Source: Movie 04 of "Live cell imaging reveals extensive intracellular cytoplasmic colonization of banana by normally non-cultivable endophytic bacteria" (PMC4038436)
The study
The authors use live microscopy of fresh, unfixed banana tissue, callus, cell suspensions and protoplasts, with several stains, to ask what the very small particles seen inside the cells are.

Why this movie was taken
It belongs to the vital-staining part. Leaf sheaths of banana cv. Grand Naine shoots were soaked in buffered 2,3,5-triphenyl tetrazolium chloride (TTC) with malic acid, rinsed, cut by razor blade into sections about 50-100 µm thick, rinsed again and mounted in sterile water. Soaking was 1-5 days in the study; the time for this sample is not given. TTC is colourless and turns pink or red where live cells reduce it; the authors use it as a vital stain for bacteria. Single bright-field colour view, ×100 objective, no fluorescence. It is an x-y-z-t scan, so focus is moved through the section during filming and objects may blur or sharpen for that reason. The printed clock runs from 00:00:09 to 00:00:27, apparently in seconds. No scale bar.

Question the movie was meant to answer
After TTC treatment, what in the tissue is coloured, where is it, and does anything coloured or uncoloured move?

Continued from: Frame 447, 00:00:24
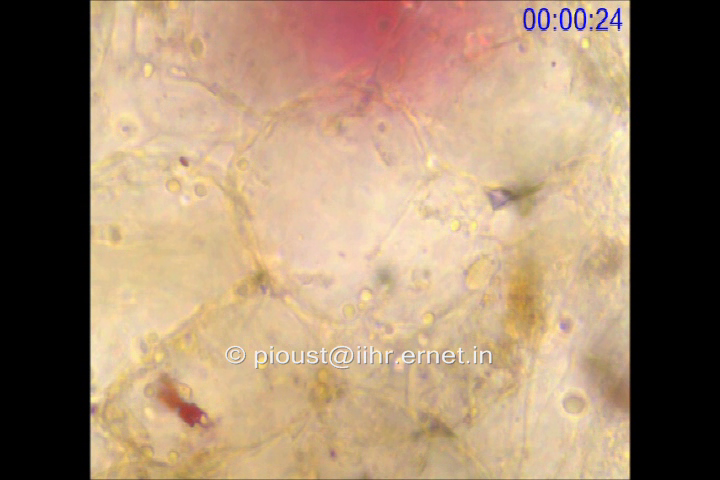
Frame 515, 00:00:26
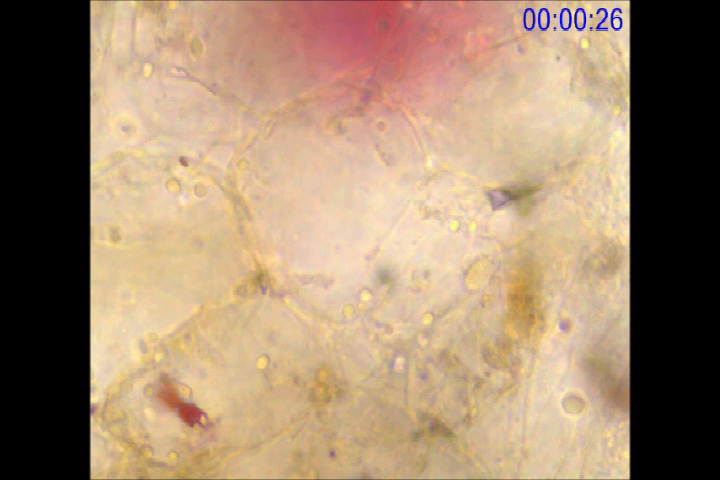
The tissue forms no visible new formazan, and only the loose minute bodies keep moving. In the clear cell, the reddish lower speck drifts slowly toward the cell's middle by between one and two of its own widths, turns slightly back, then fades, probably by leaving the focal level. The dark speck beyond the upper wall shifts about its own width and then slows. A faint body beside the clear cell's left wall and another near the wall shared with the granular cell also wander. Over the same interval the walls, formazan aggregate and refractile bodies hold still, so tissue drift does not explain these steps.

The bodies share no sustained path, and none makes a long run, which still favours Brownian jostling in fluid over streaming or vigorous swimming; weak motility cannot be excluded. The lower speck keeps absorbing green light most while it moves, so it probably carries formazan, whether it is a bacterium, an organelle or a crystal fragment. The rounded body high in the clear cell moves little now and pales to a faintly pinkish centre with a darker rim, probably refraction rather than new reduction.

The bright round bodies now visible in the lower tissue were uncovered as the caption faded; they are not new. They stay uncoloured or only faintly tinted, as plastids or droplets could.

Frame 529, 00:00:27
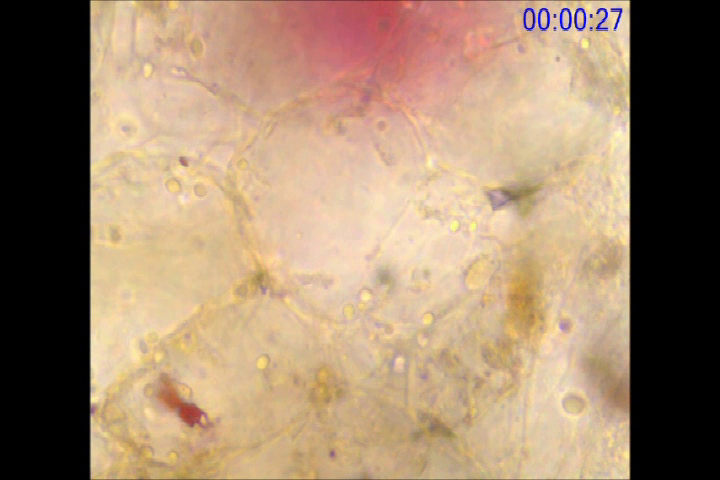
The tissue is essentially unchanged over this last half second: it forms no visible new formazan, and no body makes a run or follows a shared stream. The focal level stays steady, so the stillness of the walls, formazan aggregate and round refractile bodies cannot be put down to scanning.

The loose bodies are still jostled. The one beside the clear cell's left wall and the reddish speck lower in that cell, now nearly out of focus, keep taking small steps of about the earlier size, while the rounded body high in the clear cell and the dark speck beyond the upper wall make only slight ones. Their small net shift is what Brownian motion gives in so short a time and does not show that they have stopped; weak motility is not excluded either. The rounded body keeps its faintly pinkish centre and darker rim.

Reduction product remains confined to a few large deposits and some minute bodies while most small bodies stay uncoloured. The product's uneven location is clear, but whether plant organelles or bacteria made it is not.

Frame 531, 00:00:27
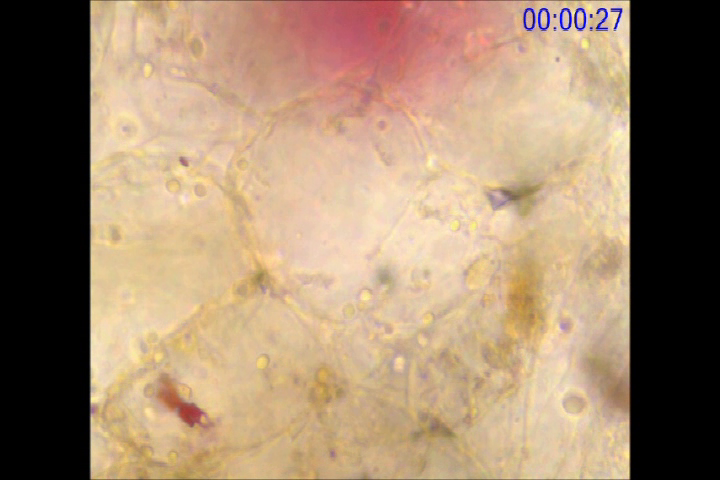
The tissue does not visibly change in this last fraction of a second: it forms no new formazan, and no body swims or streams. The walls, stained mass and formazan aggregate stay in place, and even the rounded body high in the clear cell and the dark speck beyond its upper wall make no clear step. So brief an interval cannot separate jostled, lightly held and weakly motile bodies.

A small focal shift probably explains the only difference. Several bright round bodies along the clear cell's lower wall dim, and a minute violet-dark body low in the tissue pales toward grey, while the formazan aggregate keeps its deep red. The round bodies' brightness therefore again reads as refraction, typical of plastids or lipid droplets. The violet-dark body is the fixed reddish one seen before, now out of focus, so its paling is no evidence against formazan. The aggregate's steadier colour fits absorbing reduction product, without showing which cells or organelles made it.

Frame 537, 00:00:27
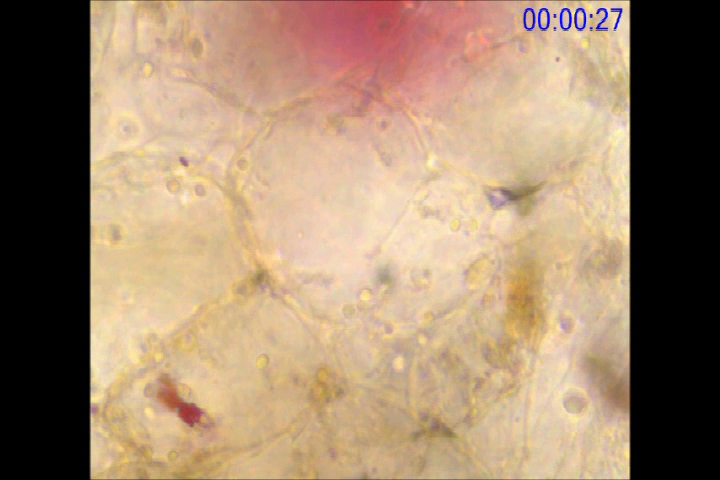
The tissue does not visibly change over this fraction of a second: it forms no new formazan, and no body swims or streams. The stained mass, the formazan aggregate and the walls hold their places. The rounded body high in the clear cell and the dark speck beyond its upper wall make no step that stands out from frame-to-frame flicker, so the interval adds nothing for or against weak motility.

The paired bodies in the granular cell dim without moving, which again fits refractile plastids, starch or lipid as focus shifts toward a level scanned near the start. The particle by the left-hand cell's wall stays dark but looks more violet than reddish-brown, as it did at that level before. Such a hue shift comes with focus, and the certain formazan of the needle changes hue through focus too, so it does not count against formazan in this particle, which still absorbs green light most. The aggregate reads as deep red throughout and is the firmer evidence of past TTC reduction, though not of whether plant or bacterial metabolism produced it.

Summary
This banana leaf-sheath ground tissue consists of large, thin-walled, probably vacuolate cells. During soaking, reducing metabolism turned soluble TTC into insoluble formazan, which records past reduction by plant organelles, bacteria or other reductants. From 00:00:09 the product is already uneven: one cell holds a compact aggregate, a large diffuse stained mass overlies neighbouring cells, a red-brown mass lies out of focus beyond the brownish aggregate, and most interiors and small bodies lack visible product. From 00:00:10 to 00:00:18, scanning through depth shows many round bodies to be refractile, as plastids, starch or lipid would be, and reveals prongs, a separate needle and several minute reddish bodies (00:00:13-00:00:17). At 00:00:18-00:00:19 the tissue loses focus; the scan then retraces the same levels in reverse, with the deposits where they were, and is nearly steady from about 00:00:22. No new formazan is seen. A minute reddish speck in the clear cell drifts about four of its own widths at 00:00:09-00:00:13, a reddish body in the lower tissue moves at 00:00:14-00:00:16 and 00:00:21-00:00:23, and several loose bodies take short, reversing steps from 00:00:20 to the end while walls and aggregate stay fixed. Brownian motion is the likeliest cause.

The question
The movie answers partly. What is coloured: clearly the diffuse mass and the intracellular aggregate (00:00:09, 00:00:14, 00:00:22, 00:00:27), plus the needle (00:00:16-00:00:19). Some minute bodies, such as those by the left-hand cell's wall, at the cell junction below the clear cell, in the aggregate's cell and in the lower tissue, absorb green light most and probably contain formazan; their hue shifts with focus, but so does the needle's. Greyish and squarish bodies absorb red and green equally and are probably refractile or crystalline. Most round bodies are uncoloured. What moves: a few loose minute bodies, both uncoloured or doubtful (the rounded body high in the clear cell, the dark speck beyond its upper wall) and reddish (the clear-cell speck, the body in the lower tissue). The large deposits and most reddish bodies stay fixed. No vigorous swimming or shared streaming is evident. The movie cannot show whether any particle is a bacterium.

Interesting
First, at least two loose moving bodies appear to carry formazan, beside fixed bodies of the same tint. The motion is clear. In the later, steady view the clear-cell speck's squared displacement grows roughly with time, as in Brownian motion, but its steadier early drift leaves slow flow, settling or weak motility open. They may be bacteria, organelles or crystal fragments. Longer fixed-focus tracking against heat-killed controls, with bacteria-specific FISH, would help.

Second, the compact formazan aggregate occupies one cell, with uncoloured round bodies touching it. That cell may have reduced more TTC, or crystals may simply have nucleated there. The localisation is clear, its cause unknown. Time-lapse during soaking, with respiratory inhibitors, could separate these. Cytoplasmic streaming is undetectable at the levels viewed, perhaps stopped by sectioning, long soaking or cell death; a viability dye would test this.

Third, the brownish aggregate beyond the clear cell resolves at 00:00:22 into granules and absorbs mainly blue light at the levels compared, unlike the formazan deposits. It may be plastids or droplets carrying oxidised phenolics; I am moderately sure that it is not mainly formazan, less sure what it is. Unstained controls, antioxidant treatment and microspectrophotometry would help, with polarised light to check for raphides.

